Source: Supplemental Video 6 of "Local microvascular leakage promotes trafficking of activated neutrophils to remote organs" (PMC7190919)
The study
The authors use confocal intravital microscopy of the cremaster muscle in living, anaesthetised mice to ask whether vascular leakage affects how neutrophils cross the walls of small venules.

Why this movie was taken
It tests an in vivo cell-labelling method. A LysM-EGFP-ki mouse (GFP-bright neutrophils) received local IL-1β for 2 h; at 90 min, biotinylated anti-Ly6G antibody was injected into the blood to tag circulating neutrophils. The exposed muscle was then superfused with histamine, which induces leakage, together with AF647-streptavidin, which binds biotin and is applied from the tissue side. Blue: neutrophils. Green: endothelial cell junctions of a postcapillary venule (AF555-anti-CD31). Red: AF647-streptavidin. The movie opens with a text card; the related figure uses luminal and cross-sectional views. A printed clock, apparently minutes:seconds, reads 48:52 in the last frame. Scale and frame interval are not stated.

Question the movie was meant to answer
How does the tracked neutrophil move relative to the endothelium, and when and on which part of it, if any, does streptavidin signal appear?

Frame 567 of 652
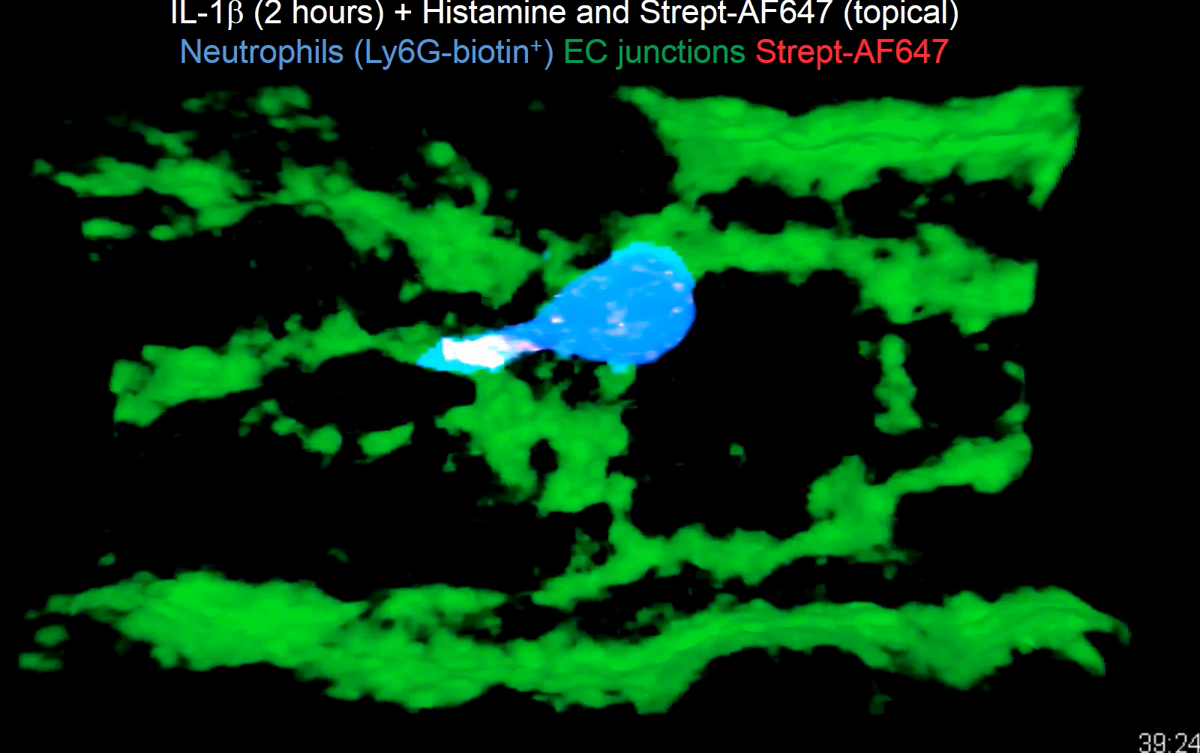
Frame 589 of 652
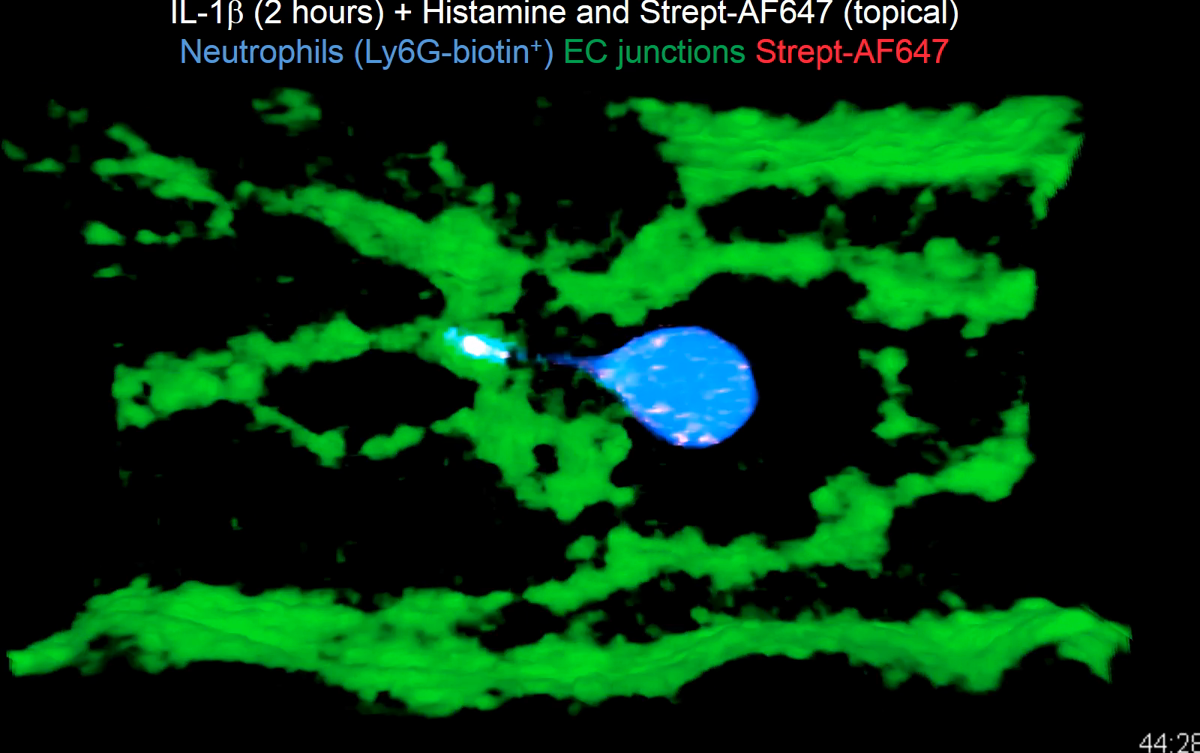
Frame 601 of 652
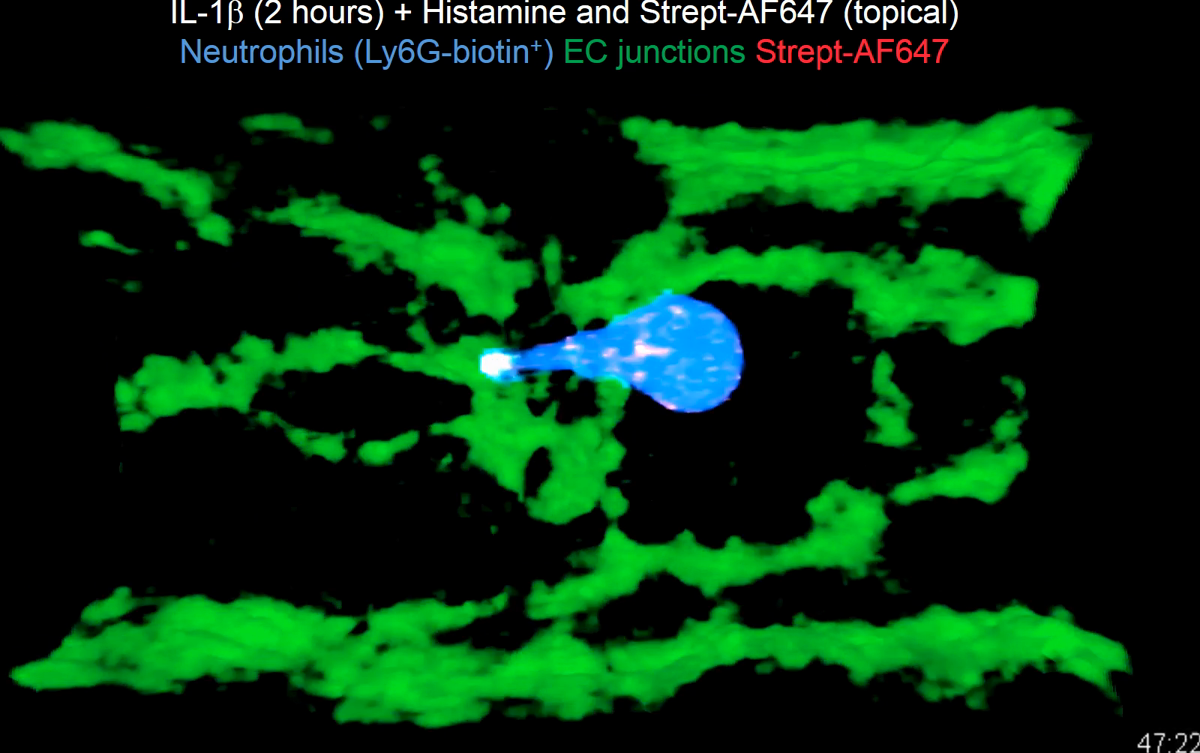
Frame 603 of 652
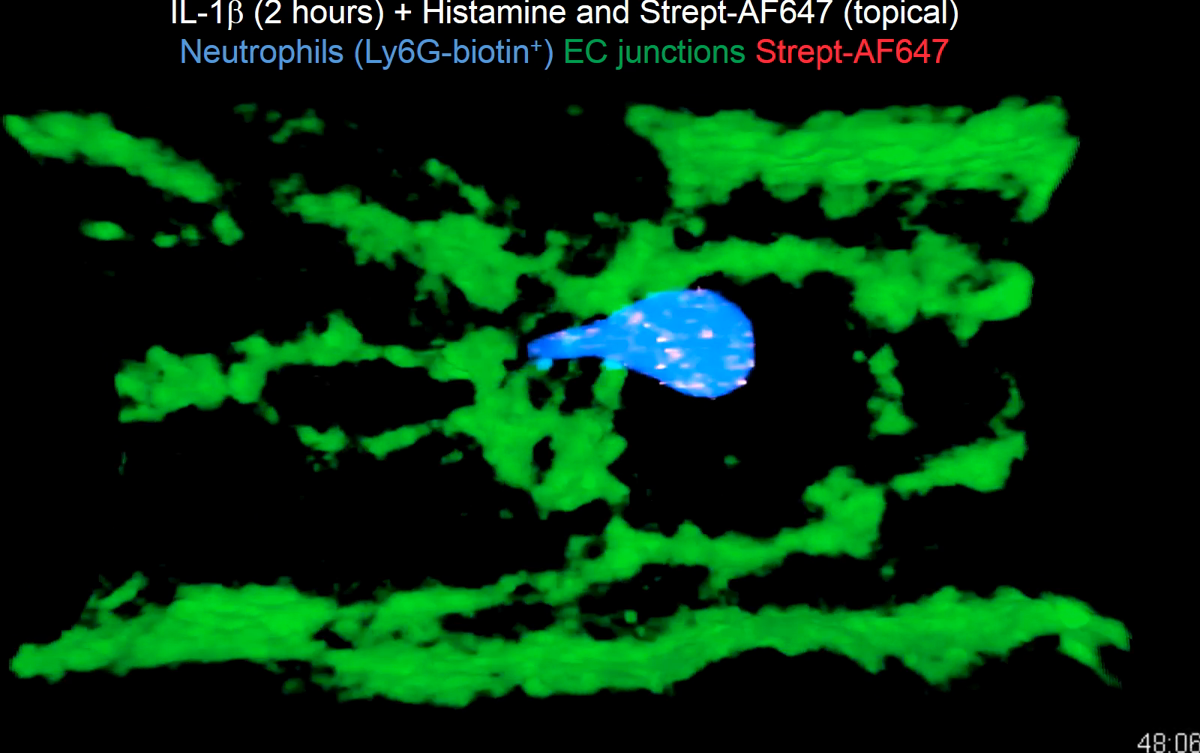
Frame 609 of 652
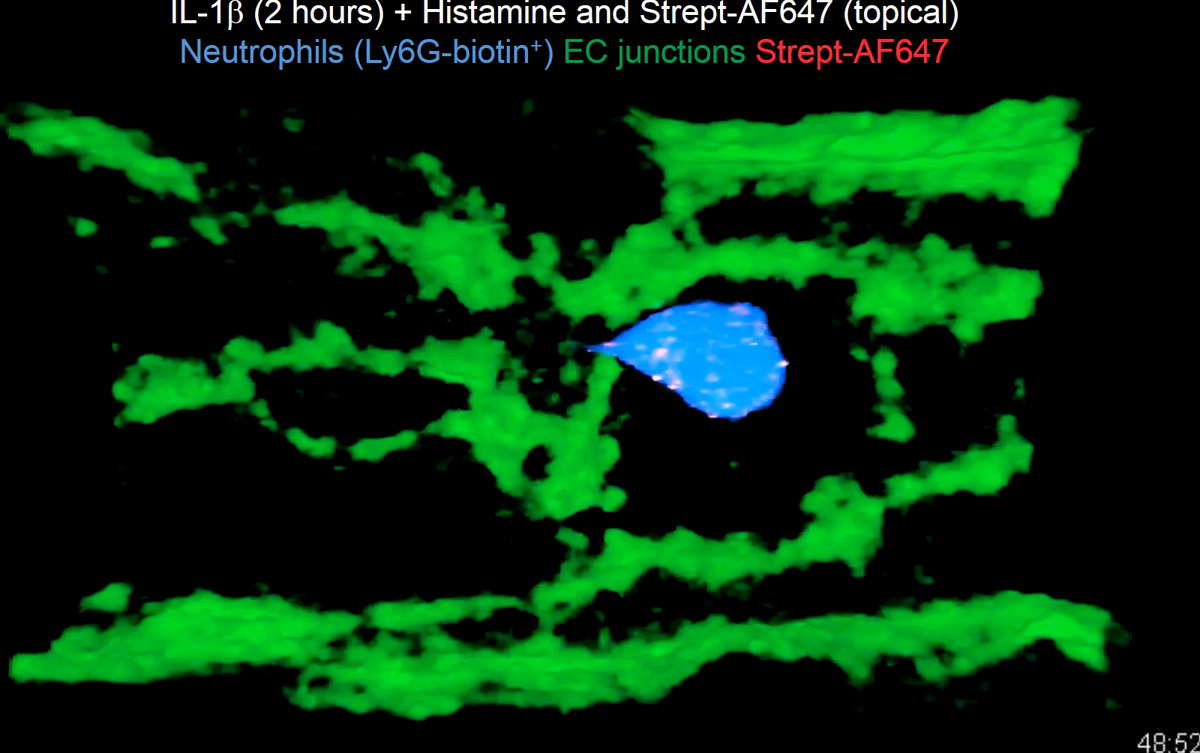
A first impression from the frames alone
The streptavidin-dense rear cap disappears at recoil, which could mean the neutrophil leaves tagged membrane at the junction. Seen: at 47:22 the tail ends in a compact, very dense streptavidin cap. At 48:06 the tail has sprung forward and its blunt tip is almost clean, and at 48:52 no cap is present and the body shows no matching gain. Just before, at 44:28, the clump was joined to the body only by a faint thread. Established: migrating leukocytes can leave membrane fragments when a rear is pulled from a tight adhesion. Inference: the neutrophil may have freed itself by shedding cross-linked Ly6G with membrane into the junction or beneath it. That would leave a neutrophil remnant in the venule wall and make the tag under-report sub-endothelial exposure. Uptake, or a cap hidden behind the cell, remain alternatives; the cap also nearly vanished at 45:55 and then came back.

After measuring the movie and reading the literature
Neutrophil's labelled tail tip disappears on release
In one filmed white blood cell slipping back into the blood, the brightly tagged tail tip disappears as the tail lets go, but everything outside the cell is masked out of the movie, so it cannot show whether the tip was pulled in and spread out or left in the vessel wall.

The tests that would decide this finding cannot be run: they need unmasked image stacks, and the movie shows streptavidin almost only inside the neutrophil outline (legend). What follows concerns one cell and one release.

A neutrophil that has reached beneath the endothelium returns to the vessel, dragging a tail whose tip is dense with streptavidin. The first reader saw that tip disappear as the tail let go. That is real: strongly red pixels at the crossing site fall from 695 at 47:22 to none at 48:06, while the tail tip, corrected for drift, moves forward 49 pixels, about 3 um by my scale estimate. Some pictures repeat while the clock runs, so only two independent images follow the loss.

Does the cell leave its tip behind? The body does not gain the lost label; it dims as well, 466 to 402 to 328 units. This counts against the authors' visible redistribution, but does not prove shedding, because total visible red had already swung between 334 and 635 with the cell attached, and hiding the junction channel at one time point changes it from 351 to 601. The rear had also dimmed to the same level at 45:55 and recovered, so this cap can fade without being lost.

No blue or red remains at the site at 48:52, even with junctions hidden. Separate EGFP-filled pieces were drawn earlier, so a large cellular remnant is less likely. A scrap poor in EGFP would be masked out, however, and Figure 7B shows that such caps occur: an interstitial neutrophil carries a red cap beyond its blue body, and red patches without an obvious cell lie along the wall. Those patches have other possible causes. Final cell area is within its earlier range, which fits simple rounding.

The source paper plots this cell with a bright tail at 41 minutes and without it at 51, and explains the change as rapid redistribution over the surface. Returned cells are about as bright as interstitial ones in Figure 7D, against large routine loss. Supplementary Figures 7 and 8 do not test for remnants. Neutrophil fragments in venule walls are established for outward migration (PMC13694715; PMC6456621); I found none reported for reverse crossing.

Verdict: the observation is confirmed, the mechanism untested. Withdrawal and spreading is favoured at about 50%, rendering alone 20%, shedding 25%. Unmasked stacks from 47:22 to 48:52 would settle it.

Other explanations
1. Shedding of tagged membrane (about 25%). For: abrupt loss, thread at 44:28, no body gain, known neutrophil fragments in this vessel bed (PMC13694715). Fig. 7B left panel, which looks unmasked, shows several red patches at or beside the wall with no obvious blue cell on them, and an interstitial neutrophil whose red rear cap extends past its blue body: a cap can be EGFP-poor, so a remnant could escape an EGFP mask. That panel is a still after IL-1beta, not labelled with histamine; the patches may be dim or out-of-plane cells, other streptavidin-binding cells or debris. Against: separate EGFP pieces were drawn at 38:41, 40:08, 44:28 (758, 1,745, 1,567 px) but none after release. Weak, since one surface may have been hand-picked.
2. Display, mask or focus alone (about 20%). For: overlay changes visible red by about 70% at one time; total varies almost twofold between neighbouring images. Against: the cap's blue leaves the site too, and the tip really retracts.
3. Uptake of cross-linked Ly6G (about 5%): no evidence either way; one ~43 s step is fast for it (inference).

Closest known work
Nearest, PMC13694715 (opened, passages read): GFP+ neutrophil fragments (about 2 um radius) in mouse venules at adhesion sites and fragment deposition in the sub-EC space, increased without Gpr84. Same: rear held in the venule wall, fragments left. Differs: outward migration, no surface tag, no reverse crossing. PMC6456621 (opened, passages): elongated neutrophils deposit microparticles from the trailing edge during extravasation; outward. PMC10431918 (opened, passages): delayed uropod detachment and elongation; no reverse crossing. PMC8284598 (opened, passages): same tag in reperfusion injury, rTEM cells streptavidin-high; no shedding in those passages. PMC7806483 (not opened, abstract only): neutrophil trails. Left as new: only shedding during reverse crossing, unproven here.

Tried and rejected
Conservation of total red as a test of shedding: fails, total varies 334-635 with no release. Anticorrelation as proof of redistribution: absent (r = -0.01 and +0.36), so redistribution is not shown either. My first r (0.15) used a densest-patch tracker that jumped to the body after 45:12; replaced by fixed rear windows. Residual red or blue at the site after release: none, but red is masked, so not decisive. Detached EGFP pieces in Videos 3 and 4: extra components of 141 and 764 px in Video 4 at frames 1661 and 1685, while the tail is still partly under red junctions; none at 1757; not evidence of shedding. Supplementary Fig. 7C-D as an unmasked control: unusable, neutrophil-masked in D. Drift: corrected, too small to explain the loss.

